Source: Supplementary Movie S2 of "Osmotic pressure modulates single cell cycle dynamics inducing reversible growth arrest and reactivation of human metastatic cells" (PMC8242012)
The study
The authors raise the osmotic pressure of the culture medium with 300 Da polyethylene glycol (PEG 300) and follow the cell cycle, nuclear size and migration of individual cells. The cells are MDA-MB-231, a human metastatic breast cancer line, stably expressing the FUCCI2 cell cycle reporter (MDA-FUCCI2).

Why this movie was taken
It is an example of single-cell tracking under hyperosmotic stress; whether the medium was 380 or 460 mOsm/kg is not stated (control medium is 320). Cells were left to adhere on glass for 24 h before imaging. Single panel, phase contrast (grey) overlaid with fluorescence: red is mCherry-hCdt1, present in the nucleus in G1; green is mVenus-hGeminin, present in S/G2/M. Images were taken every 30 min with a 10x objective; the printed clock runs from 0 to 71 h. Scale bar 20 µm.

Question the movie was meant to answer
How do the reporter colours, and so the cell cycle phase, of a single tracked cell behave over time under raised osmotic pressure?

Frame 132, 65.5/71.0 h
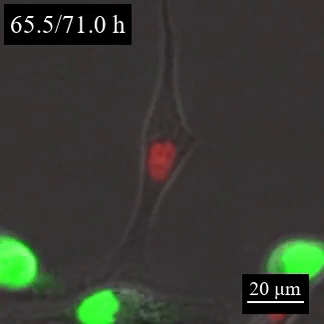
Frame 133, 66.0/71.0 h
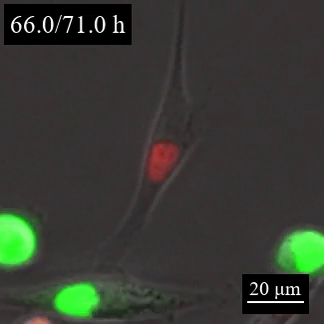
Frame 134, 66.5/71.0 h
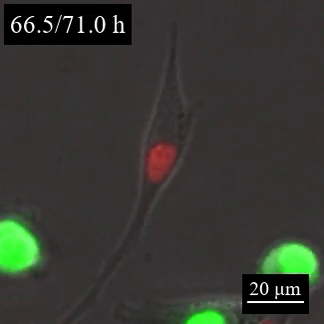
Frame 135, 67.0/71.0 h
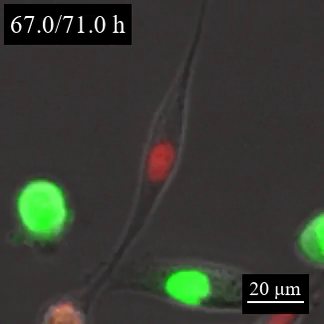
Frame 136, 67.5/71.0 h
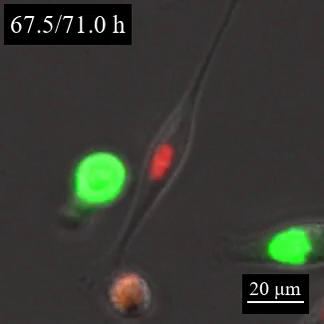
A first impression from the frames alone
One tail anchor appears to hold for about three hours while the cell stretches past 100 µm; the front fails and the cell springs back to the tail. The notes' independent measurements nearly close. The tail tip is 48 µm from the nucleus at 66.5 h. The nucleus then advances roughly 57 µm and springs back about 67 µm, which predicts a tip distance near 40 µm at 69.5 h; the measured value is about 43 µm, with a forked tip in view. This implies a tail of about 105-110 µm at 69 h and a tip fixed within several µm. Migrating mesenchymal cells usually advance by releasing the rear; here the rear outlasts the front and the whole excursion is undone. Inference: a very stable tail adhesion, or membrane stuck to glass, stores elastic tension, so the apparent migration was largely reversible stretch. Displacements assume the round neighbour and the speck are fixed to the glass.

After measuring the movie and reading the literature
Stretched cell springs back to its stuck tail
One breast cancer cell in concentrated medium stretched to over 100 µm between its nucleus and its tail end, lost its front grip, and within an hour was back beside its tail; similar snap-backs also occur in normal medium.

What cannot be shown comes first. No adhesion, force or tension was measured, frames are 30 minutes apart, and the tail tip is outside the crop between 67 and 69 h. The account below rests on one event in one cell, and the same kind of event appears in control medium.

The first reader worked from a crop that follows the nucleus. The same cell and neighbours appear in the uncropped PEG++ field of Movie S1, 38 frames later, which also identifies the medium as 460 mOsm/kg. The two round neighbours assumed to be fixed are indeed fixed to a few micrometres.

In absolute coordinates the nucleus moved 176 µm from 63.0 to 69.0 h, the last 62 µm after 66.5 h. It then returned 72 µm within 30 minutes and 39 µm more by the next frame, ending as a round cell 5-13 µm from the fork tips of its own tail. The nucleus-to-tip distance just before was 103-115 µm, depending on which tip position is used. The central story therefore stands.

Several results weaken the details. The rear end was still advancing, by about 40 µm, from 64.5 to 66.5 h. Tip positions at 66.5 and 69.5 h differ by 9-18 µm. Tail lines at 67.0-68.5 h point towards the tip region but drift by about 9 µm and do not define a sharp pivot; the 69.0 h trace failed. A faint tail end in the field movie supports holding. 'Held loosely from about 66.5 h' is as far as the pixels go, and the excursion was undone only in part.

The best explanation is loss of the front while the rear still held. Passive recoil, active contraction, contact with the round cells, and rounding of a sick cell remain open as the pull or the trigger.

The cell made an opposite 52 µm reversal at 63.0-63.5 h. By eye, two other PEG++ cells reverse similarly, of ten flagged events. So do three of ten inspected control events, including a cell that returns along a long visible tail. The automatic rates are unreliable because of identity swaps. There is thus no support for an osmotic-specific effect.

The paper reports nuclear tracks and slower migration but, in the text read and Figs 1, 2, 3 and 5, does not describe recoil or tails. Spring-like, two-ended motility with spontaneous reversals is established for this cell line on lanes. This is a large, well-measured example of a known behaviour.

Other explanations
1. Contact-triggered active retraction: the front meets a round orange cell and a green sphere lies on its flank at 68-69 h. Compatible with the main account; about 35% as trigger; untested.
2. Rounding or early death: the cell is round with a smaller red nucleus (about 530 px against 700) to the end. Rounding with an attached tail would also end near the tail. About 20% as main cause.
3. Tracking jump to another cell: rejected; the field shows the same red cell leaving the group. Under 3%.
4. Stage drift or moving round neighbours: rejected by a check. Under 2%.
5. Ordinary two-ended motion with reversals, as described for MDA-MB-231 on lanes: likely the general behaviour; supported by control events and by an automatic, only partly checked back-track showing shuttling between S1 y 413 and 485.

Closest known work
PMC11062138 (opened, passages): review of 1D mesenchymal migration including MDA-MB-231. Same: protrusions at both ends, spontaneous reversals, oscillating ends, front-rear elastic spring models, stick-slip. Differs: fibronectin lanes; in the passages read, no single 110 µm return to a rear anchor. What is left as new: one measured large example on plain glass at 460 mOsm/kg.
Not opened, abstracts only: PMC10881163 (abrupt retraction of a narrow trailing edge in fibroblasts); PMC9395190 (competing ends in 3D); PMC6863396 (membrane tension and rear retraction).

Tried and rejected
Phase-correlation drift test: zero for every frame, uninformative because static compression texture may dominate. Matching a lone red nucleus to S1 for main 116-130: ambiguous, so object tracking was used. Automatic reversal count: control 66 reversing and 80 forward fast steps, PEG++ 11 and 12; not usable as rates, since 2406 large control steps imply many identity swaps. Inspection: several hits in each panel are swaps or unclear. Tail-line pivot test: ill-conditioned; 69.0 h trace failed. Spiky tracks in Movie S5 not used; they may be tracker jumps. Title searches found no closer paper; coverage is limited.

